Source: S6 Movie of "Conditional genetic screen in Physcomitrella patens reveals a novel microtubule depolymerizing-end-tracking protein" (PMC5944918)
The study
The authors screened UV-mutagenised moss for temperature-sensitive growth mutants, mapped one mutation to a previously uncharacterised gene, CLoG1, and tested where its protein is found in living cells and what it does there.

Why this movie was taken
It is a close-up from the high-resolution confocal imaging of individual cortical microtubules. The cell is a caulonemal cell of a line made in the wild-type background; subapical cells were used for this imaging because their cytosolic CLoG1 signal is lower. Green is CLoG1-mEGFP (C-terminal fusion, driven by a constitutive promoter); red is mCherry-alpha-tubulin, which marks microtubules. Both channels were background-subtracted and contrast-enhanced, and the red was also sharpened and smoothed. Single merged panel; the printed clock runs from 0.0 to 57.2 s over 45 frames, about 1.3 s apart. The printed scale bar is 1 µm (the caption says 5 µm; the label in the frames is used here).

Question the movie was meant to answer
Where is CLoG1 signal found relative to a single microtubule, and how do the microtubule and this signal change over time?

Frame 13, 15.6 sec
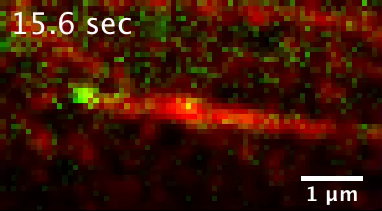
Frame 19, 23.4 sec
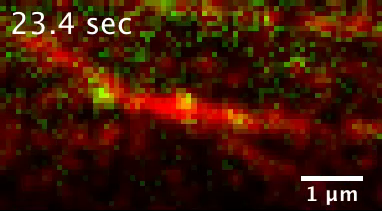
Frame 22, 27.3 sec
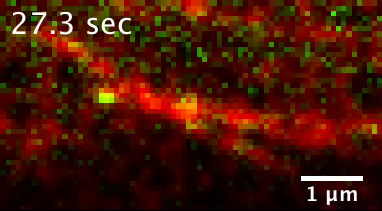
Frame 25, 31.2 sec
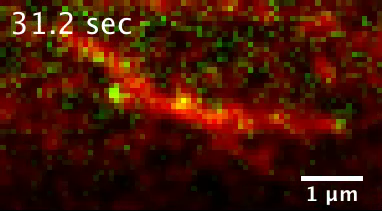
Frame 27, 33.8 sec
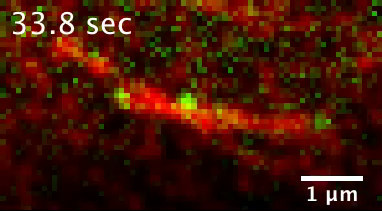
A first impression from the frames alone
CLoG1 sits on both retreating ends of one microtubule, and on the faster end before its retreat is seen. Seen: the slower end keeps a CLoG1 cap throughout. A weaker CLoG1 spot stays at the field edge from about 16 s and moves inward with the tubulin edge only after 28.6 s. The ends approach each other, so polymer is lost and the filament is not simply sliding. Established: classical plus-end trackers of the EB type follow growing ends, so occupancy of two shrinking ends of opposite polarity is unusual. Inference: CLoG1 recognises a feature shared by non-growing ends, such as exposed GDP-tubulin or curled or tapered protofilaments. If the edge spot was a paused end, CLoG1 arrives before fast loss begins and could prime it. It could equally bind any end that lacks a GTP cap. Polarity here is inferred from speed alone.

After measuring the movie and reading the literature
CLoG1 spot lay inside the shrinking end
In this moss cell the CLoG1 spot taken to sit on a microtubule's fast end before it shrank was really a patch roughly 1 µm inside that end, and the spot moved with the end only once the end had reached it.

Not tested: whether other fast ends in the wide-field movie become loaded away from any patch, how often a shrinking end would meet a patch by chance, and whether the same molecules are carried. The general mechanism therefore stays open.

The first reader made two claims. The first, that CLoG1 marks both retreating ends of one microtubule, is right and already published: the left cap retreats at 1.9 µm/min and the right at about 4.9 µm/min, and Fig 8A plots this very microtubule. The second, that CLoG1 sits on the fast end before it retreats, is an illusion of cropping.

The spot near the right edge is real and roughly doubles the local green from 15.6 s, but the microtubule leaves the frame there. The close-up is a crop of the wider S3 Movie, found at one fixed place in all 23 frames compared. There, in 6 of 6 frames from 13 to 26 s, tubulin extends 0.6-1.2 µm beyond the spot. Green at the true end is 3-8 grey levels, against 21-41 on the spot. At 28.6 s the end reaches the spot; afterwards green moves with the end and the old position is empty. The outer segment is dim, so weak tip signal is possible, and the end was not measurably shrinking during the wait: it may have been paused, as the reader supposed, only without the spot on it.

The catastrophe movies give two more approaches. S9 is clear: an inner spot drifts outward, the end about 1.2 µm farther is at background green until it shrinks, and a bright cap then travels inward from the meeting point. S8 is marginal: a spot lies about 0.8 µm inside and later moves with the end, but it strengthens near the onset of shrinkage, tip green was raised in some earlier frames near a crossing microtubule, and only two retreat-period frames are cleanly bare. So 3 of 3 visible approaches have the same order, two clearly; it is unknown whether they are separate cells. S5 and S7 start with loaded ends.

Seen: the positions and the order. Inferred: that the end picks up the patch. Delayed fresh binding remains a strong rival, and it is close to the authors' own reading. Speed gives no consistent answer: S8 and S9 hint at slowing, S6 speeds up.

The nearest opened papers are the source itself and a Dam1 study of complexes coupled to shrinking ends. What remains new is the corrected position of the S6 spot and this order in three microtubules.

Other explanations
(1) First reader: CLoG1 on a paused end primes retreat. The wide field shows polymer beyond the spot: 0.04. The end may indeed have been paused at 13-26 s, but without the spot on it. A patch inside the end could still influence loss; untested.
(2) De novo binding to a shrinking end after a delay, with the inner spot coincidental or formed at onset. For: the authors' reading of S8/S9; punctate lattice signal is common, so an encounter is expected by chance; the S8 spot strengthens near onset. Against: the moving track continues from the spot in all three, and S6 green does not add up (35-41 before, 25-31 after). 0.4, may be mixed with pickup.
(3) Tip CLoG1 hidden in the dim outer segment in S6: background subtraction clips weak green, so low-level tip CLoG1 cannot be excluded. S8 has high background at its tip but only two clean bare frames, so it is a weak counter-argument.
(4) Patch on a separate microtubule: it lies on the filament line and leaves with the tip; 0.05.

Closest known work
PMC5944918 (opened, source) is nearest: same protein, same movies, both-ended tracking and association after catastrophe. What is left as new is the correction that the S6 edge spot lies inside the end, and the order seen in three microtubules. PMC4821239 (opened, passages only): the Dam1 complex couples to depolymerizing ends (its reference list includes processive movement with them) and may diffuse on the lattice; same general kind of behaviour, but a yeast kinetochore complex studied in vitro. Abstract only: PMC9859758 (Kar9 +TIP body persists on growing and shrinking yeast ends; CLoG1 is not seen on growing ends) and PMC4154291 (kinesin-13 diffuses to ends and removes tubulin). No follow-up on CLoG1 localisation was found in one open search.

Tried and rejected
One-step sigmoid fits on S3 locked onto the wrong step; replaced by a contiguous threshold at 25, 30 and 38, which agree that the end is beyond the patch but give no significant slope at 13-26 s. Single-frame fits in S8/S9 are noisy, so kymographs and a joint model were used. A common speed change at pickup was tested and rejected as inconsistent. The caption's 5 µm bar was rejected: the printed 1 µm bar agrees with the S3 scale and Fig 7C. Not run, no calls left: census of other fast ends in S3, chance-coincidence test.

